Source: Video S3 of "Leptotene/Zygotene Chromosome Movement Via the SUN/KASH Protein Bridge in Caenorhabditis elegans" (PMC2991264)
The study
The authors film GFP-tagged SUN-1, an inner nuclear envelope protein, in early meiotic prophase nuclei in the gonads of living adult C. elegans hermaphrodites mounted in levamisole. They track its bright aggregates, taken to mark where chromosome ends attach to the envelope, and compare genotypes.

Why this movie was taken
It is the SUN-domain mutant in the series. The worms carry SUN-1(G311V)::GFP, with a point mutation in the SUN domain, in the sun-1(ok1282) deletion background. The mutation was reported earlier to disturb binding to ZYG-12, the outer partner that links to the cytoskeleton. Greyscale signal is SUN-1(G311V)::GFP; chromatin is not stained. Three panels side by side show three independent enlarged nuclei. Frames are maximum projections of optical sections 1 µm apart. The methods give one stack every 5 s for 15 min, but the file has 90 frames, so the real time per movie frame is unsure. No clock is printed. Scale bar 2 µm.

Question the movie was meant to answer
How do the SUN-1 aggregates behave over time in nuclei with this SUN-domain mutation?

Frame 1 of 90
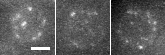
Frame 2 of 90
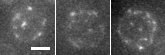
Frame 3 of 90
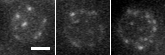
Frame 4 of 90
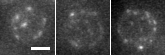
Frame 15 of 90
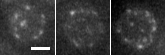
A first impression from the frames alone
One elongated flank site may slowly divide into a moving part and a part left behind. The flank signal starts as one elongated focus with a tail (frames 1-6). By frame 16 it reads as two spots roughly 0.6 µm apart. The upper one creeps toward the top focus, while a faint spot recurs near the old position once nuclear drift is allowed for (frames 39, 44, 61, 90). Read by eye, the gap grows to about 0.9 µm by frame 39, 1.0 by frame 61 and 1.3-1.4 by frame 90. My notes followed only the upper spot and concluded there was no lasting split; this is the best candidate against that. Inference: two chromosome ends sharing an aggregate separate because only one feels residual force or is free to diffuse, or the moving end leaves some SUN-1 behind.

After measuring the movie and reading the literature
Two neighbouring envelope spots slowly drift apart
In one of three filmed worm germ-cell nuclei whose chromosome ends should be cut off from cytoskeletal pulling, two envelope spots that start too close to tell apart end about 1.4 µm apart, because one creeps along the envelope while the other stays put.

In this mutant SUN-1 should no longer hold ZYG-12 properly, and chromosome ends should sit almost still on the envelope. The question is whether one site in the left nucleus nevertheless divides. The decisive test, depth of each part at frame 1 with a chromosome-end marker, cannot be run on a projected movie, so division itself is unproven.

The movement is real. Unrolling the envelope after fitting the nucleus outline gives a fork on the right flank. The lower branch keeps its place and exceeds the adjacent gap in 88 of 90 frames. The upper branch creeps 1.24 µm, the largest net movement of 22 tracks in three nuclei; the next is 0.48 µm. The gap grows from about 0.55 µm at frames 7-12 to 1.36-1.41 µm at the end. Rigid rotation misfits the upper spot by 0.61-0.74 µm, and correcting centring error from four static foci leaves its movement at 1.25 µm. Neither of the other two nuclei shows it.

Was it one site? Frames 1-3 do not decide. From frames 4-6 two components about 0.4 µm apart pass a test that isolated spots pass in 1 of 99 bins, while the flank passes in 4 of 5. Model-fit gain alone was unsafe. Two neighbours overlapping in projection are therefore more likely (about 60%) than division of a shared aggregate (about 30%). Shedding of SUN-1 is unlikely, since the lower spot does not build up, although its radial peak dims late.

The cause is untested. Steps of the upper spot correlate with the top and upper-left foci, but the shared net shift disappears after correction, so I do not claim a collective slide. Diffusion, creep and residual motor force all remain.

The paper reports restrained, oscillatory movement, constant aggregate numbers and no exchange in eight of eight nuclei (Fig. 2A). Its track map seems to be the right-hand nucleus. A net change of about 45° lies within its 27-59° arcs, so the mobility is ordinary; the opening gap is not shown. Later work on the same mutation gives arcs up to 50° and attributes residual motion to diffusion.

So the first reader's observation stands for one pair in one nucleus. The reading that a shared aggregate divided is possible but not favoured. It would qualify 'no exchange' only if the raw stack showed a single aggregate at the start.

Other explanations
1. True division of one aggregate, one part moving, one left: about 30%. For: the track runs back to about 0.3-0.4 µm; frames 1-3 fit one spot nearly as well. Against: two components by frames 4-6; a single aggregate never resolved; paper scores zero splits in 8 of 8 G311V nuclei (Fig. 2A). Not testable here: ends, depth, intensity.
2. The moving end sheds SUN-1: about 5%. Against: the lower spot is there from frames 4-6 and does not build up. For: its radial peak dims late, so a dispersing remnant is not excluded.
3. Rotation or drift: about 3%. Against: 0.61-0.74 µm misfit, 1.25 µm after correction. For: top focus also misfits, sphere assumed.
4. Noise in the lower spot: under 2%; 88 of 90 frames.
5. Driver (not exclusive of the above): diffusion, chromatin creep or residual motor force. Net speed 1.4-2.8 nm/s depending on whether the file spans 15 or 7.5 min. One track cannot separate them.

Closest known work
Nearest: PMC3649994 (passages opened): sun-1(jf18) = G311V; average arc 26°, maximum 50°; tracks small with little overlap. Same residual mobility; no separating pair in the passages read.
PMC2991264 (source, opened): same movie, restrained motion, zero exchange.
PMC9908027 (passages opened): X pairing centres at 18.7 nm/s in sun-1(jf18), residual movement attributed to diffusion; single loci, not pairs.
PMC5920155 (passages opened): X end tracked in sun-1(jf18), lamina state limits residual motion; splitting and fusion noted where forces act.
PMC3591285 (passages opened): different SUN-1 mutant; splitting absent where movement is restricted.
Left as new: one pair whose gap grows to 1.4 µm in G311V. Mobility itself is known.

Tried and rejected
Noise as source of the lower spot. Rigid rotation. Free-width fits of frames 1-6 locked on to 75° and were dropped for fixed-width fits. BIC gain alone: false positives in 17 of 30 bins of one isolated focus, so height-ratio and gap criteria were added. Collective slide of the upper envelope: correlations persist but the net co-movement vanishes after centre correction, so withdrawn as an explanation. That correction also cuts the upper spot's frames 15-90 movement from 0.86 to 0.58 µm. Flux conservation: unusable. Depth from radius: inconclusive. Repeat in nuclei 2 and 3: not found.

